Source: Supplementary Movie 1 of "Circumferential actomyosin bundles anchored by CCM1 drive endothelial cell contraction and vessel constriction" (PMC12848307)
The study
The authors use living zebrafish embryos to ask how endothelial cells, the cells that form the vessel wall, behave while small trunk vessels remodel between 2 and 4 days post fertilisation (dpf). They image intersegmental vessels (ISVs); arterial ISVs link the dorsal aorta to the dorsal longitudinal anastomotic vessel.

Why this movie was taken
It is a live check on measurements made from still images, showing one arterial ISV at 2-3 dpf with no treatment described. The line is Tg(fli1:GAL4FF); Tg(UAS:EGFP-UCHD), an endothelial actin reporter that marks both cell borders (junctional actin) and the cell cortex. The display is inverted greyscale: darker means more signal. There are two panels of the same vessel; going by the related figure, the left is the front side and the right the back side (the panels themselves are not labelled so). Spinning-disk confocal projections; 36 frames, printed clock 00h00m to 17h30m, so about 30 min apart. Scale bar 20 µm. Text labels and arrows were added by the authors.

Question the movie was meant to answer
What do the individual endothelial cells and their borders do over time in this vessel, on each side of it?

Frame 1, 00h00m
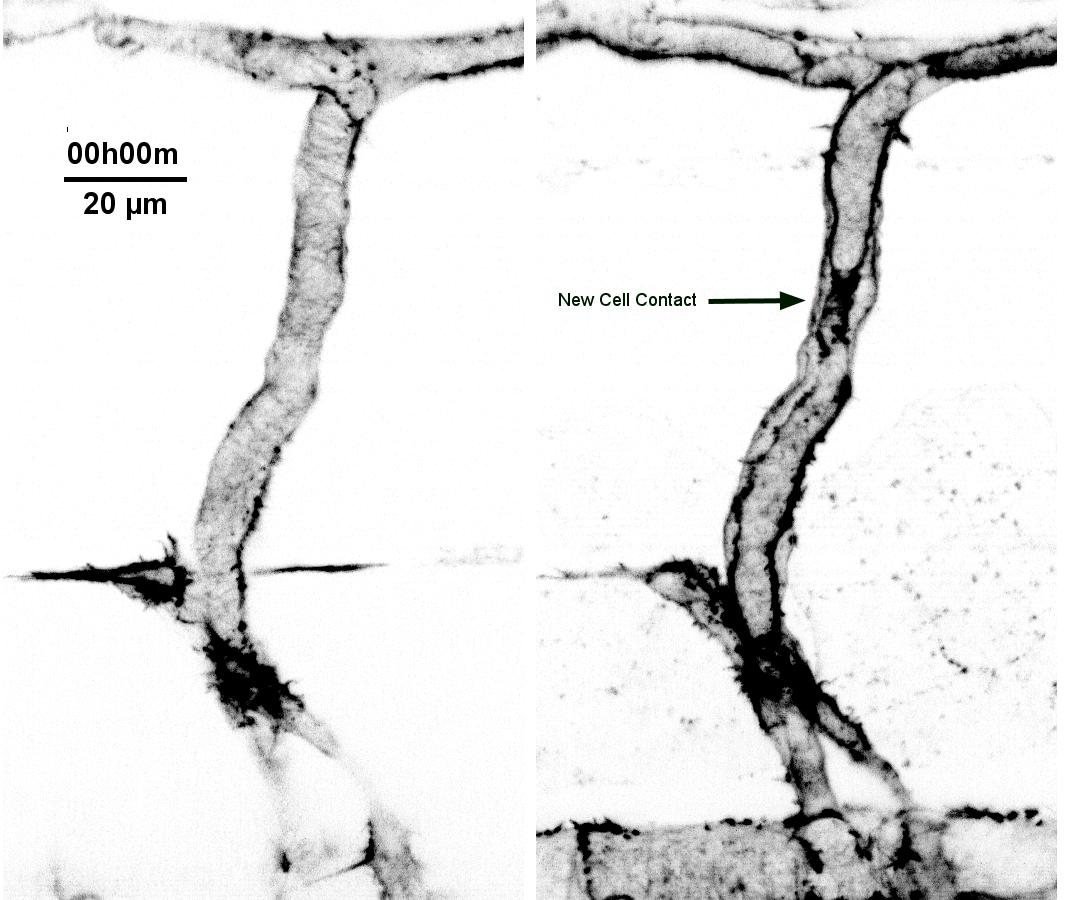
An arterial ISV is a narrow tube of a few thin endothelial cells, wrapped around a lumen and joined at adherens and tight junctions. It carries blood from the dorsal aorta, the wide vessel along the bottom, up to the dorsal longitudinal anastomotic vessel. In other work, these cells migrate, change shape and exchange neighbours without opening the tube, by remodelling junctions and the actin attached to them. EGFP-UCHD binds filamentous actin, so it outlines borders and shows the cortex; this movie asks how those borders move on each side of the vessel.

The tube is already formed, with no gap in its wall. On the presumed front, a broad cortex with fine, mostly transverse actin striations and few internal borders suggests that one or few cells cover much of the wall. On the back, strong borders run lengthwise, so cells there lie side by side. One border tapers to a rounded end at a dense, irregular actin patch, where the authors mark a new cell contact; probably neighbouring cells are meeting there and their junction is still immature.

Near the base, actin-rich, spiky cells join two lower branches and a process along the midline. These probably include venous or lymphatic-fated sprout cells, but this reporter cannot identify them.

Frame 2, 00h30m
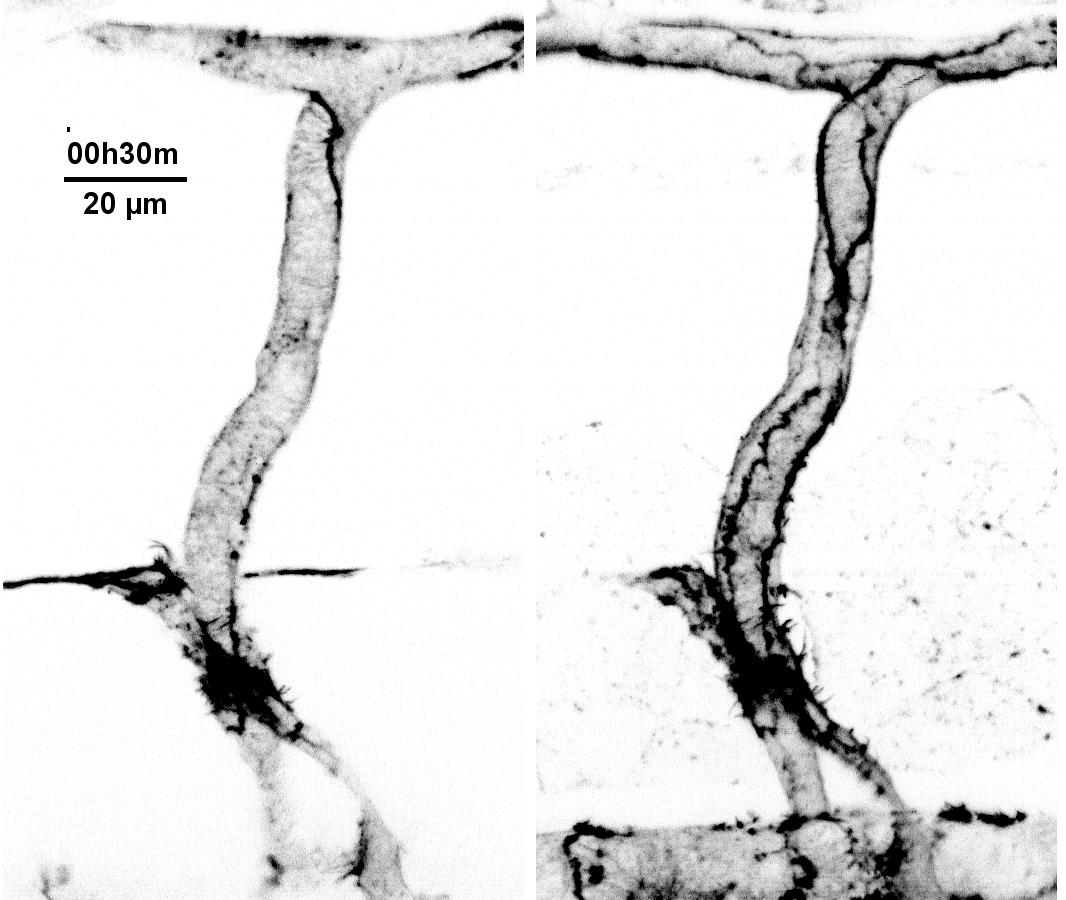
On the back wall, the cells at the new contact are probably turning a loose meeting point into a proper junction. The rounded border end of half an hour ago has sharpened into a V, whose two sides converge on a narrower, denser strand of actin running down the vessel axis, where the patch was broad and ragged. That fits overlapping cell edges being gathered into one seam, although actin alone cannot show that VE-cadherin or ZO-1 has assembled there.

Lower down, one lengthwise border has become a continuous, saw-toothed line lying further onto the back face. In other endothelial work, such serrations mark junctions where small actin-driven protrusions push across the neighbour while contractile bundles pull back, so this border is probably being actively remodelled. A slight turn of the vessel, or a different split between front and back, could account for some of its shift.

The front wall keeps its striated cortex with few borders, and the tube stays intact. The basal cells still extend filopodia.

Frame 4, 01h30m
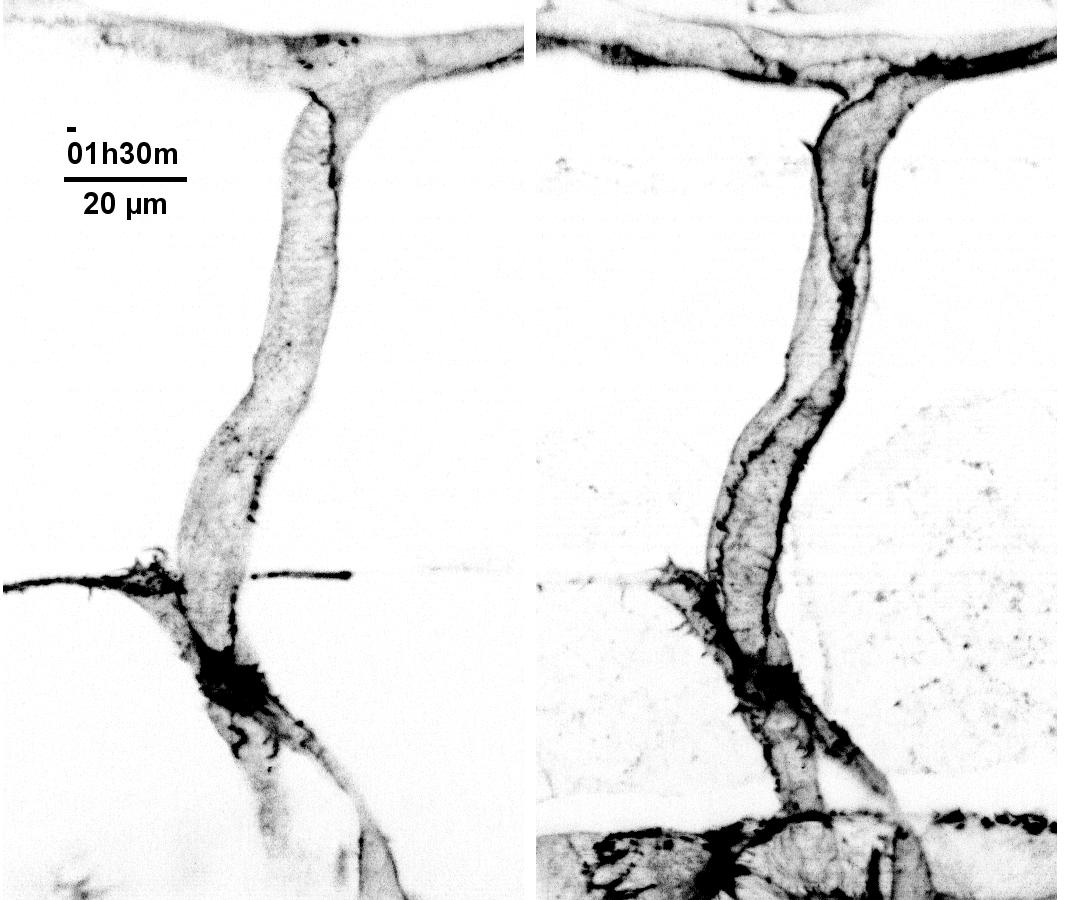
On the back wall, the cells are probably consolidating the new contact into a seam. Its dense actin is now a compact rod below the tip of the upper cell, and at its lower end it runs into the lower cell's border, where it was a patchy strand at 00h30m. The tip itself has moved only slightly. The upper and lower cells show denser cortical signal than the paler wall between them, suggesting distinct cells. Since the front lacks borders at that level, one pale cell may be wrapping around the tube and meeting itself; two pale neighbours remain possible.

Along the lower cell, one border first straightened from its deep saw-tooth, then kept smaller serrations, while the opposite border lost most of its spikes and became a thick, smoother line. Protrusive activity has probably given way to tensed junctional actin there. Nearby filopodia also retracted, although the basal cells remain spiky. The tube stays intact.

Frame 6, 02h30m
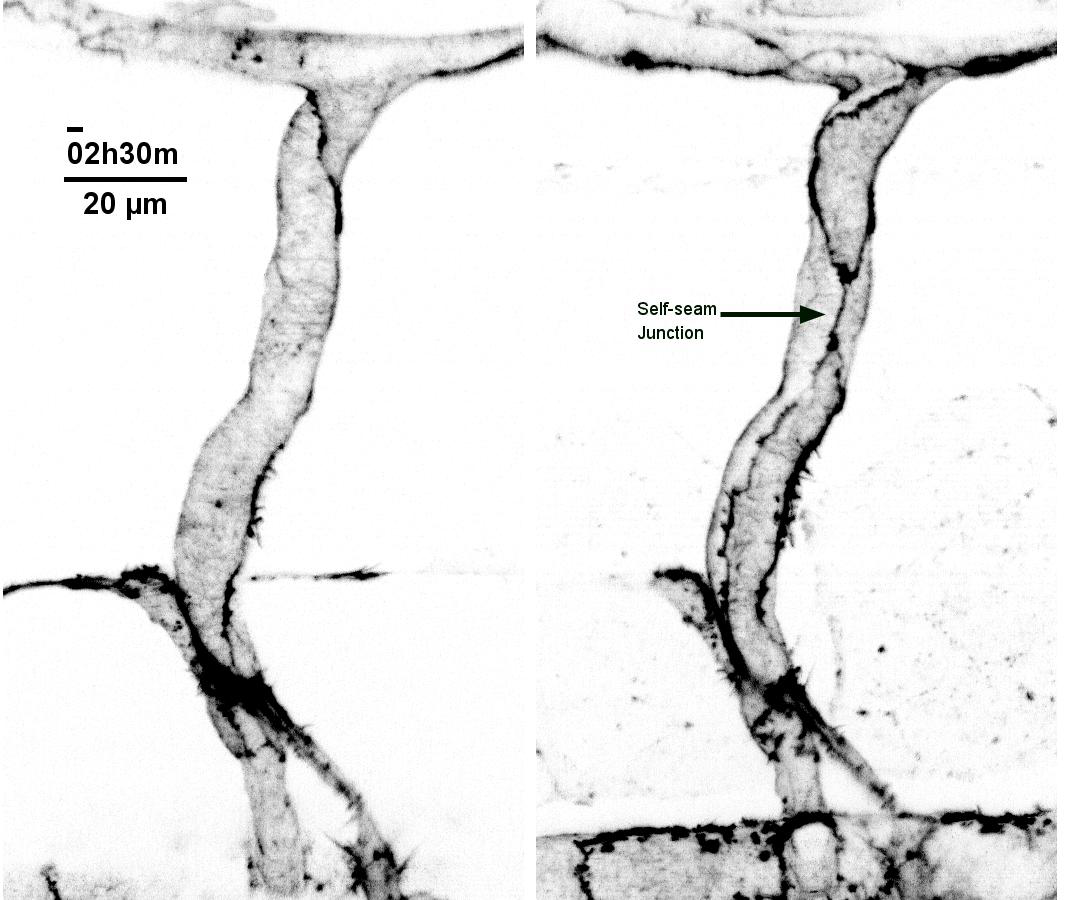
The pale middle cell is probably now sealing the tube by itself: its two edges meet along the back wall in what the authors mark as a self-seam junction, with no matching border on the front. This favours the single-cell reading over two pale neighbours. The dense actin rod first broke into a thinner strand with a thick lower stretch, then slimmed to a fine line with a dense spot at each end, where the seam meets the tapered tips of the upper and lower cells. Actin is probably being cleared as the new contact matures, remaining where three borders converge, sites likely to bear extra tension. The seam has hardly lengthened, so this is mainly refinement.

The lower cell's thick border has become beaded and sprouted fine spikes, so the smoothing at 01h30m was a temporary lull rather than a settled state. Its opposite border has thinned toward the top, suggesting uneven junctional remodelling. The wall shows no gap.

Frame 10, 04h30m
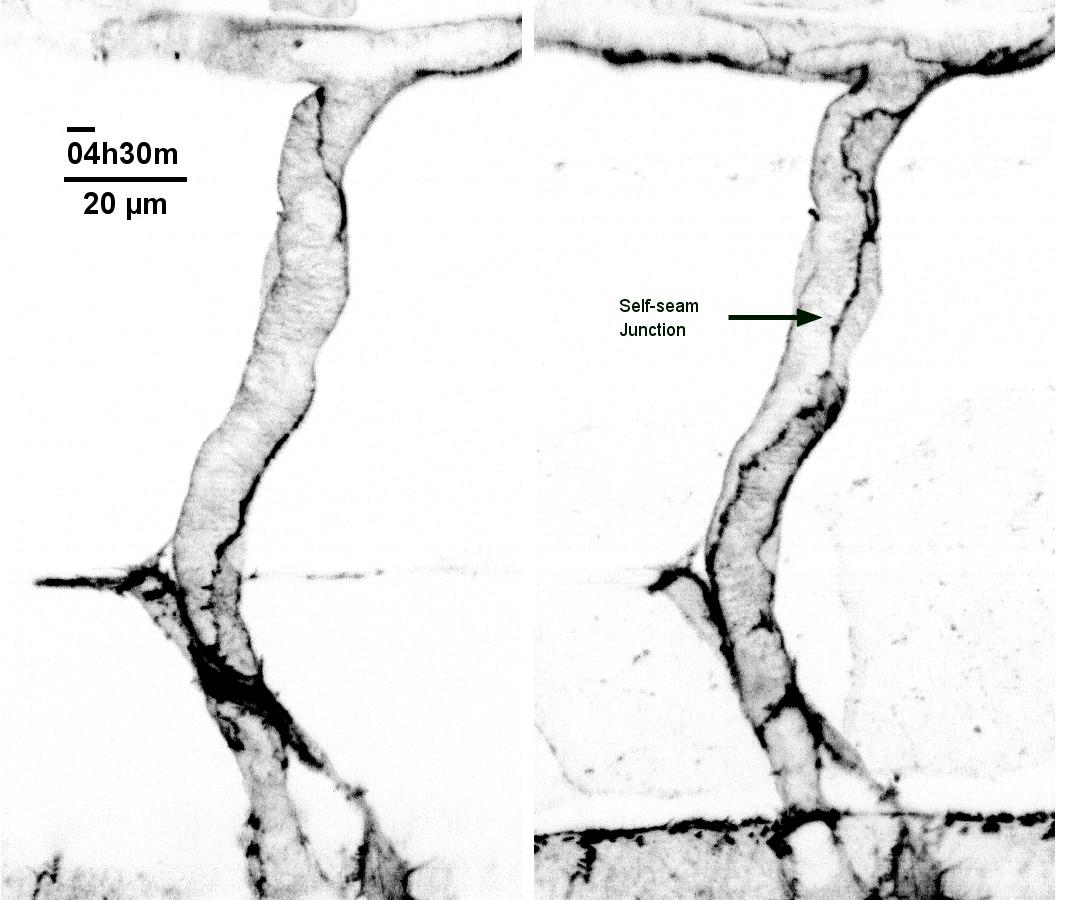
The pale middle cell is taking over more of the tube wall as its neighbours draw apart, so a longer stretch is now enclosed by one cell closed on itself. Its self-seam roughly doubles, from about 11 to over 20 µm. Both tips retreat from the first half hour: the upper cell's by about 6 µm toward the dorsal vessel, the lower cell's by about 4 µm toward the aorta. The upper cell also narrows on the back wall, to a strip under 3 µm wide by 04h30m, without gaining wall on the front, so vessel rotation alone cannot explain its loss. Whether the middle cell pushes or its neighbours pull away cannot be told from actin. The seam first wavers, then straightens, probably as slack junction comes under tension. The tube here widens from about 12 to 14 µm in projection, so the middle cell is covering a wider stretch as well as a longer one.

The lower cell's spiked border becomes smoother, while dense actin gathers at its retreating tip. At the base, tangled actin resolves into an arched border between the lower cell and a paler basal segment, probably a clearer junction. The wall remains unbroken throughout.

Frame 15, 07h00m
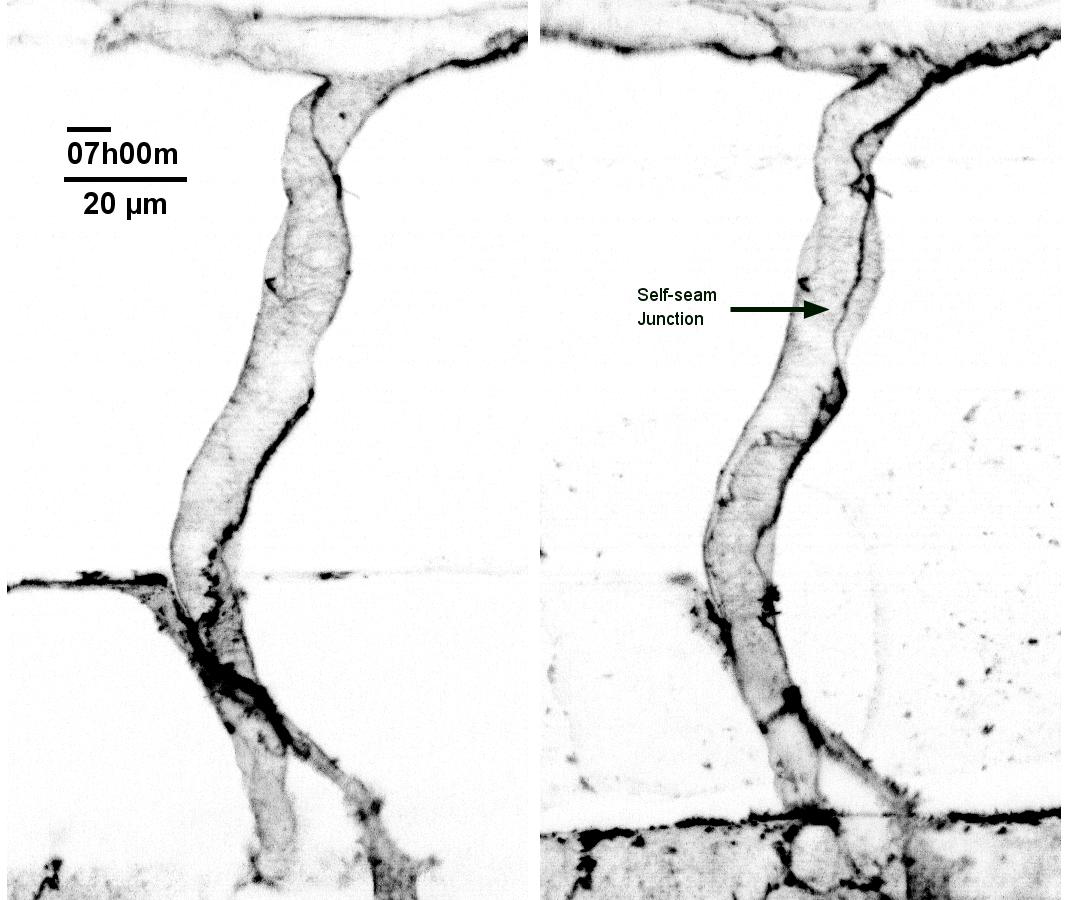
The middle cell is still taking over wall from its neighbours, but seam growth has slowed: the self-seam adds about 6 µm, mostly at its upper end, to reach about 28 µm. The upper cell narrows to a thin strip within the first half hour, then changes little. The lower cell's broad, ragged front flattens into a nearly transverse border nearer the aorta, while a slim, actin-dense tail still holds the seam's lower end, probably as an adhesion resisting detachment. A brief actin patch flares on the seam around 06h00, then clears.

The self-sealed stretch is now at its widest, 14-15 µm in projection, and its front wall carries its most clearly transverse actin striae, a layout suited to resisting or tightening the tube's girth. Curved actin lines also appear there late; they are finer than junctions and change shape between frames. In another arterial ISV from this study, circumferential bundles come and go within about 20 minutes, so these are probably bundles too, although a border cannot be excluded.

Below, a short transverse actin border on the back collapses to a spiky cluster at the vessel edge, and the adjoining front border turns jagged again. The basal arched junction holds, and the wall stays unbroken.

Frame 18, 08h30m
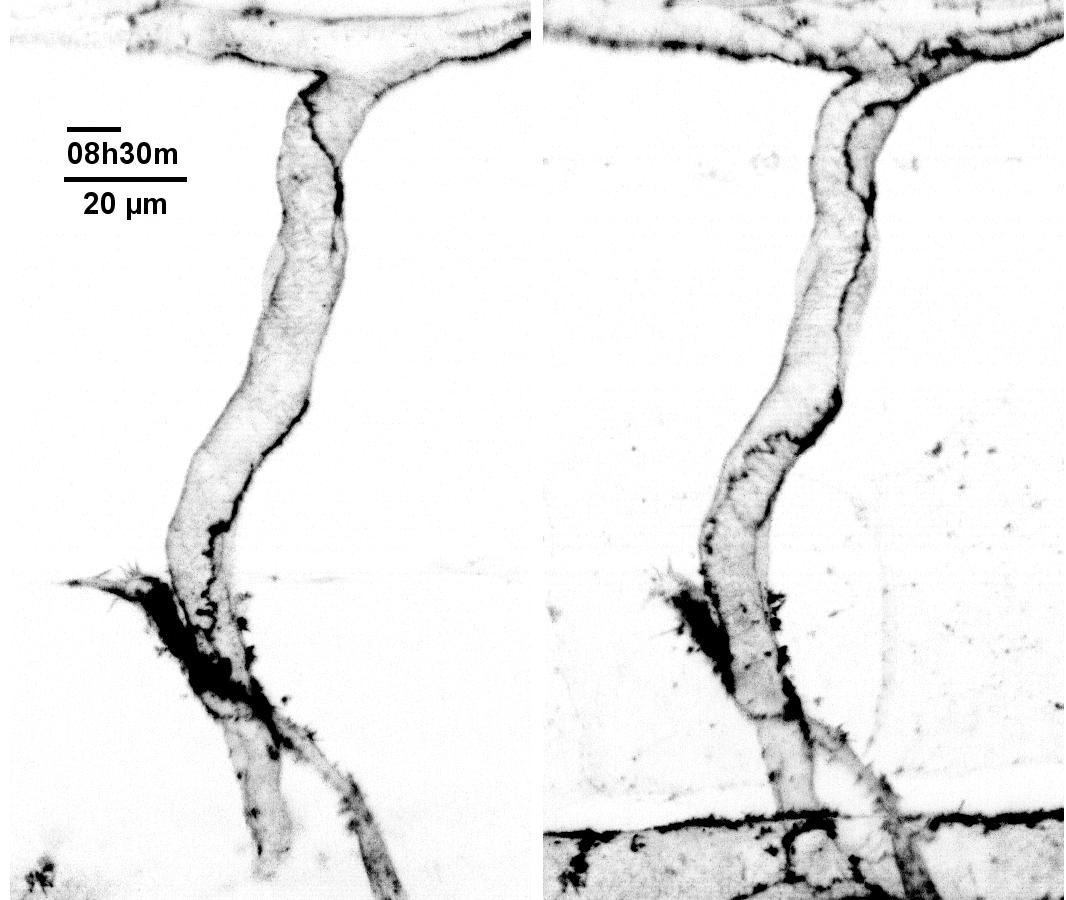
The middle cell has stopped gaining wall, and its neighbours' edges are again being remodelled in place. Its self-seam keeps roughly the same length, near 29 µm, because both ends shift 2-3 µm toward the aorta: the lower cell's dense tail shortens into a stout wedge, while the upper cell's strip re-widens and its tip creeps down. The upper cell does not lose wall on the front as it regains some on the back, so its earlier narrowing was probably a true, reversible shape change rather than vessel rotation. The lower cell's nearly transverse border tilts and becomes zigzag, probably reflecting renewed protrusion and pulling across that junction.

On the front, the curved lines crossing the tube fade, which favours cortical bundles, but a fine line along the margin away from the seam persists, so a fold or faint border there cannot be excluded. The fine striae become less clearly transverse as the self-sealed tube narrows by about 1 µm.

The largest change is at the base. The spiky cell first thins its midline process, then withdraws it to a short, filopodia-tipped stub, while actin condenses in its body beside the vessel. This suggests retraction with cortical contraction. The arched junction thins but holds, and the tube wall stays unbroken.

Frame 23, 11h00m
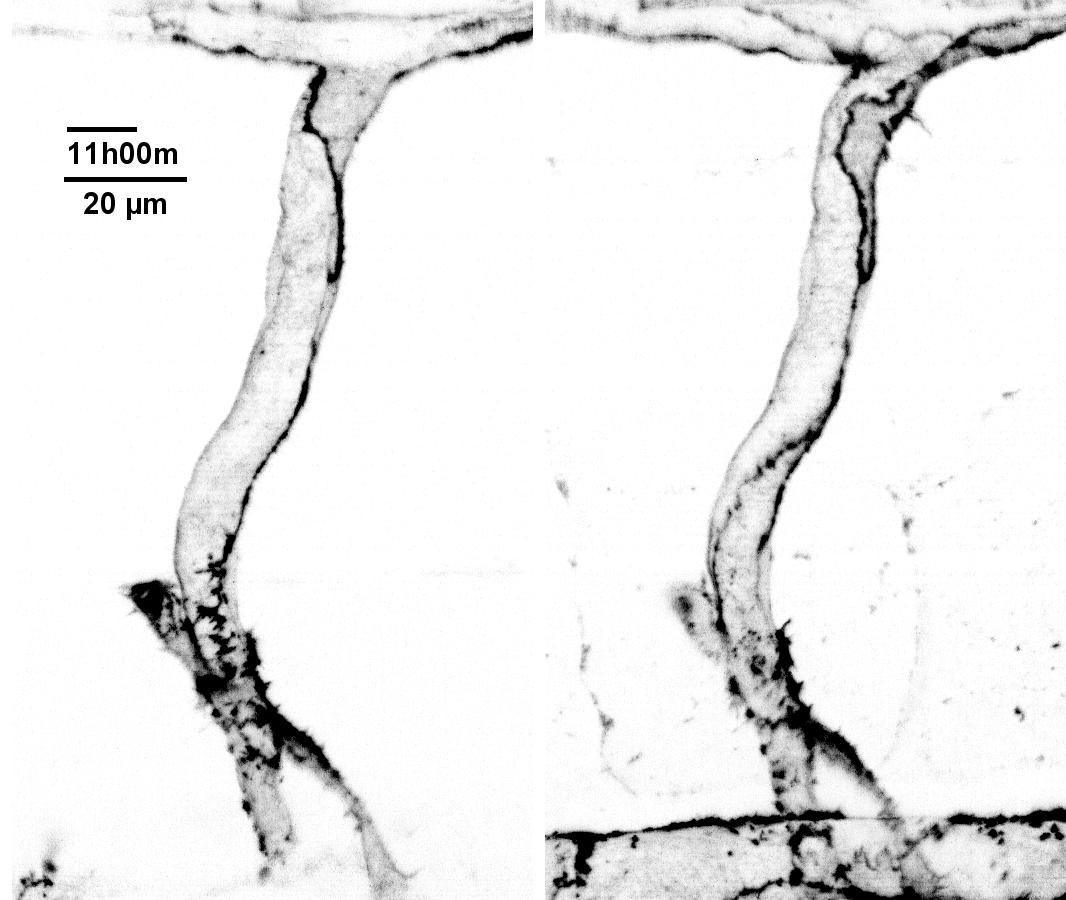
The upper cell is now reclaiming wall, and the middle cell's self-sealed stretch is shrinking. The upper cell's tip has crept about 11 µm toward the aorta, in two bursts either side of a pause near 10h00, as a narrow tongue outlined by two junctions. The lower cell's tip hardly moves, so the seam falls from about 29 to about 17 µm: its growth was reversible. The upper cell also puts out filopodia near the dorsal vessel late on, suggesting active protrusion, and it gains wall on the back without losing any on the front, which argues against rotation. The tube around the seam narrows slightly, to about 12 µm, and its front striae no longer run mainly across it; the two may be linked, but dimming of the cortex also makes striae harder to see.

The lower cell remodels more in place. Its zigzag border smooths into an oblique, beaded line and its actin wedge slims, probably as protrusion gives way to tension, while its front border becomes spikier.

At the base, the spiky cell briefly re-extends a midline process around 10h00, then rounds to a blunt end and loses much of its dense actin. Actin builds up instead along the upper part of the slanting branch, whose lower end narrows and pales. The arched junction becomes patchy, without a visible gap.

